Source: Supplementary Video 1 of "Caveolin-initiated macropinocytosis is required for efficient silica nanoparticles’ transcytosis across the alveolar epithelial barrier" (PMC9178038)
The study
The authors use live-cell, super-resolution and electron microscopy, inhibitors and RNA interference to study how cultured human alveolar epithelial cells interact with and handle amorphous silica nanoparticles, which form agglomerates in aqueous suspension.

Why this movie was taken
It is the live view of the actin cytoskeleton together with nanoparticle agglomerates at the apical side of the cell. The cells are A549, a human lung epithelial line, transiently transfected with eGFP-Lifeact, which labels F-actin (green). Red is fluorescent silica nanoparticles, nominally 50 nm in diameter, added to the culture dish; a red spot is an agglomerate. No inhibitor is mentioned for this movie. It is a single panel of confocal live-cell imaging. The printed clock is min:sec and runs from 00:00 to 09:58; with about 300 distinct images this is roughly 2 s per image (many frames are duplicates). The yellow scale bar is 2 µm. The cell boundary is not separately labelled.

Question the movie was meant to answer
How do the actin fibres and the nanoparticle agglomerates behave over time at the apical side of the cell, and is there any relation between the two?

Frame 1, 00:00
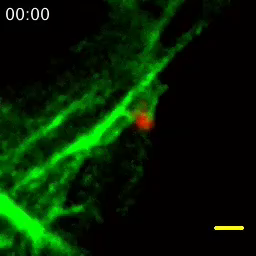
This A549 cell carries a cortex of actin filaments beneath its apical membrane, some loosely meshed and some cross-linked into bundles. In such cells, filament assembly, disassembly and myosin II tension generally keep this network turning over within seconds to minutes, and it shapes the membrane, powers protrusions and can either block or drive the uptake of particles. Lifeact reports where F-actin is dense, but not which way filaments grow or whether myosin pulls on them. The experiment asks whether silica that reaches this surface moves with the actin, or the actin rearranges around it.

At the start, the cell has thick, roughly parallel bundles running through a fainter meshwork, with an even denser bundle crossing at an angle near their base. The main bundle frays into finer side branches, which suggests filaments joining or splitting along it. One silica agglomerate, about 1 µm across and so made of many 50 nm particles, with a dimmer portion beside it, lies at the margin of the labelled actin. Short branches from the main bundle reach it and partly frame it. That contact could mean attachment, early engulfment or chance overlap; without a membrane marker, I can't tell whether the silica is outside or already inside the cell.

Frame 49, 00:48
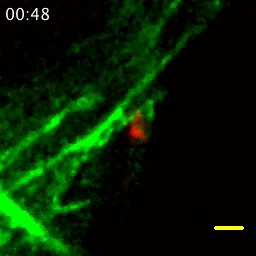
The silica agglomerate stays with the cortex and takes a first, sudden step along it. It moves only about 0.3 µm until about 00:30, then hops roughly 0.7 µm toward the bundle's base within about 10 s and holds there until 00:48. The main bundle and the dense crossing bundle barely shift, so this isn't the whole cell or stage drifting. In fibroblast lamellipodia, surface beads ride retrograde actin flow at a steady 3 µm/min or so, matching the actin itself (PMC5299216). A hop between pauses fits that less well than a tether being pulled or slipping, or a loosely held cluster turning about one attachment point.

The agglomerate also changes outline, and its dim and bright portions shift relative to each other, which suggests turning or deformation, though tilt through the focal plane could look similar. The short actin branch remains in contact or overlap with it, without closing into a ring.

Meanwhile, the main bundle loses F-actin signal beyond that branch point, while its side branch becomes more distinct, consistent with filaments rearranging. No clear actin build-up around the silica favours phagocytic-style engulfment yet.

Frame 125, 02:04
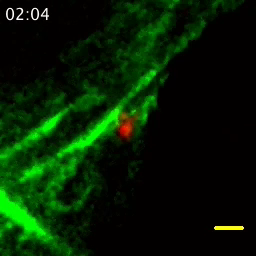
The silica agglomerate is drawn in against the main actin bundle, but not steadily. It first slips back about 0.4 µm away from the bundle's base by 01:15, undoing part of its earlier advance. It then turns inward and covers roughly 1 µm by 01:55, at nearly 2 µm/min in the fastest stretch from about 01:25. The bright end of the bundle barely moves, so the silica isn't simply riding on it. The backward slip and the renewed step both argue against steady retrograde flow. A local pull by nearby thin filaments, slippage or release of a tether, or movement with the membrane would fit better.

The agglomerate also becomes more compact, with a dim portion still next to the bundle, probably through turning or compression, although tilt remains possible.

The cortex remodels around it: the fine loop beside the main bundle closes up against it early on, consistent with lateral bundling, while the bundle's connection toward its base thins. The hooked branch farther back bends and fades. No actin ring forms around the silica, so engulfment remains unproven.

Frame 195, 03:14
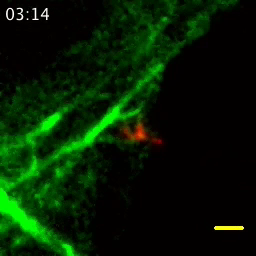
The silica agglomerate stops being drawn in and opens out while staying attached to the cortex. From about 02:25 its compact mass becomes lobed. A thin tail pointing away from the labelled actin flickers from about 02:31 and is steady from about 02:56, until the whole spans nearly 3 µm. Its inner lobe hardly leaves its place near the main bundle, so this is spreading or unfolding rather than release. Actin-linked membrane could be pulling a loosely held cluster at several points; a chain of particles swinging into the focal plane could look the same.

The actin beside the silica reorganises over the same period. The loose outer strand draws in and becomes a distinct short branch above it, while a faint second strand appears below from about 02:39. Together they form an open fork, not a closed phagocytic cup.

The main bundle also regains a continuous link toward its base, reversing the earlier thinning, and a cross-strand now joins it to the neighbouring bundle. The hooked branch has dispersed. This timing suggests local coupling, but not which side drives it. Around 02:33-02:39 small silica crosses the actin near the bundle's base and leaves within seconds, so merely passing over actin doesn't hold silica here.

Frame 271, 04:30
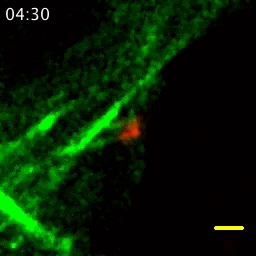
The cell's cortex keeps hold of the silica agglomerate, which folds back into a compact mass about 1.5-2 µm across. Its outer arm swings sideways by 03:27, stays extended until about 04:17, then disappears within roughly 13 s, while the inner edge barely moves from its place beside the bundle. The arm therefore probably pivots on an attached inner part and is drawn in late, perhaps by membrane or thin actin, although tilting out of focus could also hide it.

The main bundle loses the link toward its base that it had just regained: this thins from about 03:39 and is gone by 04:05, along with the cross-strand to its neighbour. Its dense middle lengthens baseward as the far end thins, consistent with filaments being redistributed or selectively disassembled.

The upper branch blurs and its junction slides baseward by up to 1 µm. The fork now meets the silica's inner face but leaves the outer side open, so there is still no closed cup. The bundle's break precedes the silica's collapse, which is suggestive timing but not proof of cause.

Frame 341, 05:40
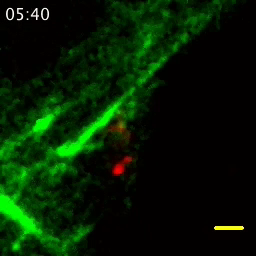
The cell's cortex draws the silica agglomerate about 0.8 µm further in, until its inner lobe meets the main actin bundle. Nearly all of this happens between about 05:00 and 05:20, again as a step between pauses, and the compact agglomerate opens into lobes as it moves. As the gap narrows, the upper actin branch shortens or merges with the bundle, and Lifeact signal overlaps the silica's upper lobe from about 04:53. This fits short-range pulling through thin actin or membrane, though the overlap could be vertical stacking.

Free silica shows what an untethered particle does. Small agglomerates float through the medium around 04:34-04:53, each in view for a second or two, and bright clusters appear singly at 05:32, 05:37 and 05:40, the last with two parts and nearly 3 µm from the held agglomerate. The held silica looks faint only in those moments, because the silica display is rescaled in every image, so this dimming says nothing about uptake. The held agglomerate keeps its lobed form throughout, so the bright cluster isn't a piece broken from it. The partial actin overlap is still not a closed cup.

The bundle's basal end thickens into a blunt, dense tip, consistent with filament gathering or contraction. A spur also grows from the crossing bundle's end by 04:53 and persists, so remodelling isn't confined to silica contacts.

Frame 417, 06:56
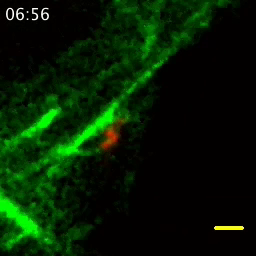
The cell's cortex keeps the silica agglomerate tethered and, late in the interval, draws it deeper into the notch between the main actin bundle and its lower branch. The passing bright cluster is gone by 05:43, and the silica beside the bundle keeps the same multi-armed form, so the two neither merged nor exchanged a visible arm. Another free particle crosses the medium at 06:15-06:17 and leaves, while this one stays.

The agglomerate holds its place until about 06:20, then slides roughly 0.4 µm baseward and becomes compact by 06:31. At about 06:35-06:40 it steps a further 0.4 µm inward and curves, edging slightly deeper by 06:56, again a pause followed by a short pull.

The lower branch grows more distinct before this step, by 06:05-06:31. Its tip reaches the silica's inner side around 06:44-06:50, then draws back slightly. That order fits the branch helping to guide or pull, but doesn't prove it. Meanwhile the main bundle thins near its base at 06:31 and is rejoined by 06:43, while the neighbouring bundle lengthens from a blunt patch into a rod. The silica's outer face still lacks actin, so no closed cup has formed.

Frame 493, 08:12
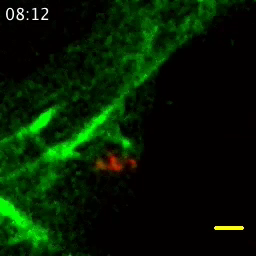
The cell's cortex loosens its close hold on the silica agglomerate, and new actin then extends from the main bundle into the gap. The agglomerate stays beside the bundle until about 07:25, steps outward by 07:34, and by 07:47 has swung round and spread. It then shifts toward the bundle's base, ending about 1.8 µm from its 06:56 position and spanning nearly 3 µm. This reversal shows that the earlier inward pull was not a committed step in uptake; tether slack, slippage or membrane movement could explain it.

A short spur appears by 07:34, a faint patch by 07:50, a triangular web by 07:59, and by 08:12 a branch with a dense tip pointing toward the silica's outer lobe. Almost none of this actin is there when the silica first swings out, so actin did not visibly push it off the bundle. The web then grows to over 1 µm² while the silica moves baseward ahead of it, so pushing from the trailing side becomes possible. A stretched actin-rich membrane link would look the same.

Meanwhile the lower branch shrinks to a stub, the main bundle's blunt outer end tapers, and its base broadens. Free silica clusters drift over the crossing bundle at 07:36-07:42 without sticking. The actin still forms no closed cup.

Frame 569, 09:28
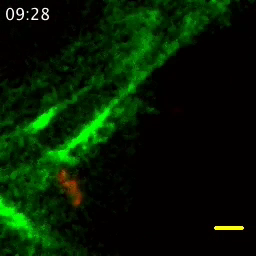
The cell's cortex carries the silica agglomerate past the main bundle's base, into the faint meshwork before the crossing bundle. The agglomerate keeps its three-lobed chain while turning steeper, so it moves as a coherent body. It travels just over 3 µm: a first stretch of about 0.7 µm by 08:29, then two jumps of roughly 1.1 µm (08:37-08:50 and 09:03-09:16), each followed by a pause. The bundles stay nearly in place, so a local pull or tether changeover fits better than bulk cortical flow.

The new actin branch lies on the trailing side. Until about 08:30 its leading point keeps within roughly 0.6 µm of the silica as the silica moves off, which fits either actin pushing from behind or a link under tension. It then shortens to a web and folds back against the bundle as a band and small loops, and the gap widens to about 1.3 µm during the first jump. The largest moves therefore happen as this actin withdraws, so the branch probably doesn't push them; one link releasing while another holds is likelier, though no link is visible.

The crossing bundle's free end meanwhile thins and recedes about 1 µm, so filaments are also lost from the densest actin nearby. Free silica drifts through the medium in several bursts, each spot gone within seconds, while this agglomerate persists, which supports tethering. There is still no closed actin cup.

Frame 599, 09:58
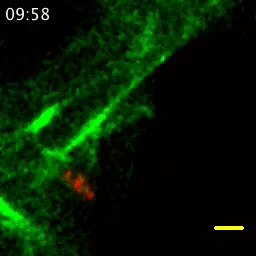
The cell's cortex stops carrying the silica agglomerate and holds it beside the main bundle's base, as another pause after the jumps. Its inner lobe stays within about 0.5 µm, while the outer lobe swings away from the crossing bundle by 09:38, back by 09:48, and out again by 09:53. This rocking fits a chain anchored mainly at its inner end, with the outer end loose enough to be moved by fluid or membrane. Separate silica spots at 09:38 and 09:48 vanish within 5 s, strengthening the contrast with free particles.

Actin keeps remodelling: the small loops beside the bundle give way to a spur by 09:43 and then a faint web, which still points toward the silica at 09:58 without clearly joining it. Meanwhile the neighbouring bundle loses its thin outer tail.

Across the movie, silica movement and nearby actin changes often coincide, supporting local mechanical coupling, but no closed cup forms. Tethering is well supported; actin-driven transport and uptake remain unproven without inhibition or a membrane marker.

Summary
The A549 cell's apical actin cortex is a fine meshwork crossed by bundles that rebuild within tens of seconds while the parallel bundles creep only about 1 µm baseward. The silica agglomerate stays with this cortex for ten minutes, travelling about 6 µm net toward the crossing bundle in pauses and short steps, some of them reversed. It hops at 00:30-00:40, slips back, reaches the main bundle by 02:04, unfolds by 03:14, refolds by 04:30 and sits in the notch beside the bundle at 06:56. It then swings outward (07:34-08:12), jumps past the bundle's base by 09:28 and rocks there until 09:58. Free silica repeatedly floats through, including the bright cluster at 05:40; the held agglomerate's dimming at such moments comes from display rescaling.

Meanwhile, the main bundle repeatedly loses and regains its basal link, branches, webs and spurs form and vanish near the silica, and the crossing bundle's free end thins and recedes late on. Probably the silica is tethered to membrane coupled to this cortex, in which filament turnover and perhaps myosin tension shift the load. Neither the tether nor the force generator is labelled.

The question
The movie answers partly. It clearly shows that the actin fibres remodel continuously and that the agglomerate moves intermittently, turns and changes shape. A relation is supported: the silica lingers beside actin (00:00, 02:04, 06:56), a branch grows on its trailing side as it moves off (07:50-08:30), and free silica crosses the same actin within seconds without being held.

The relation isn't fixed. The bundles move far less than the silica, and the largest jumps come as the trailing branch withdraws. The movie's legend reads the trailing fibre at 08:00-08:30 as pushing; the timing allows that for the first move but fits the later jumps less well. One cell without actin inhibition can't show whether actin pushes, pulls, merely tethers or reacts. No closed cup appears, and without a membrane marker, uptake can't be judged.

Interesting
1. The neighbouring bundle condenses from a long fibre (00:00) into a short, dense rod (05:40-09:58) as its faint ends are lost. This could be myosin-driven contraction, selective disassembly of its ends or tilting out of focus. I'm confident of the change, not the cause. Labelled myosin II, blebbistatin and z-stacks would test it.

2. The agglomerate opens and refolds (03:14, 04:30), then becomes a three-lobed chain (08:12-09:58). Several membrane attachments could be stretching a loose cluster, with implications for the particle size the cell meets. I'm moderately sure it deforms, because tilt can mimic this. Fast volumetric imaging with a membrane dye, compared with agglomerates on fixed cells, would separate these.

3. A web, then a branch with a dense tip, fills the gap behind the silica after it swings out (07:50-08:12), and folds away around the jump at 08:37-08:50. It could be actin pushing from behind, actin assembling inside a stretched membrane link, or a chance protrusion. I'm confident of the order, with low confidence in a causal link. Pulling a trapped bead, with and without Arp2/3 or formin inhibition, would test it.

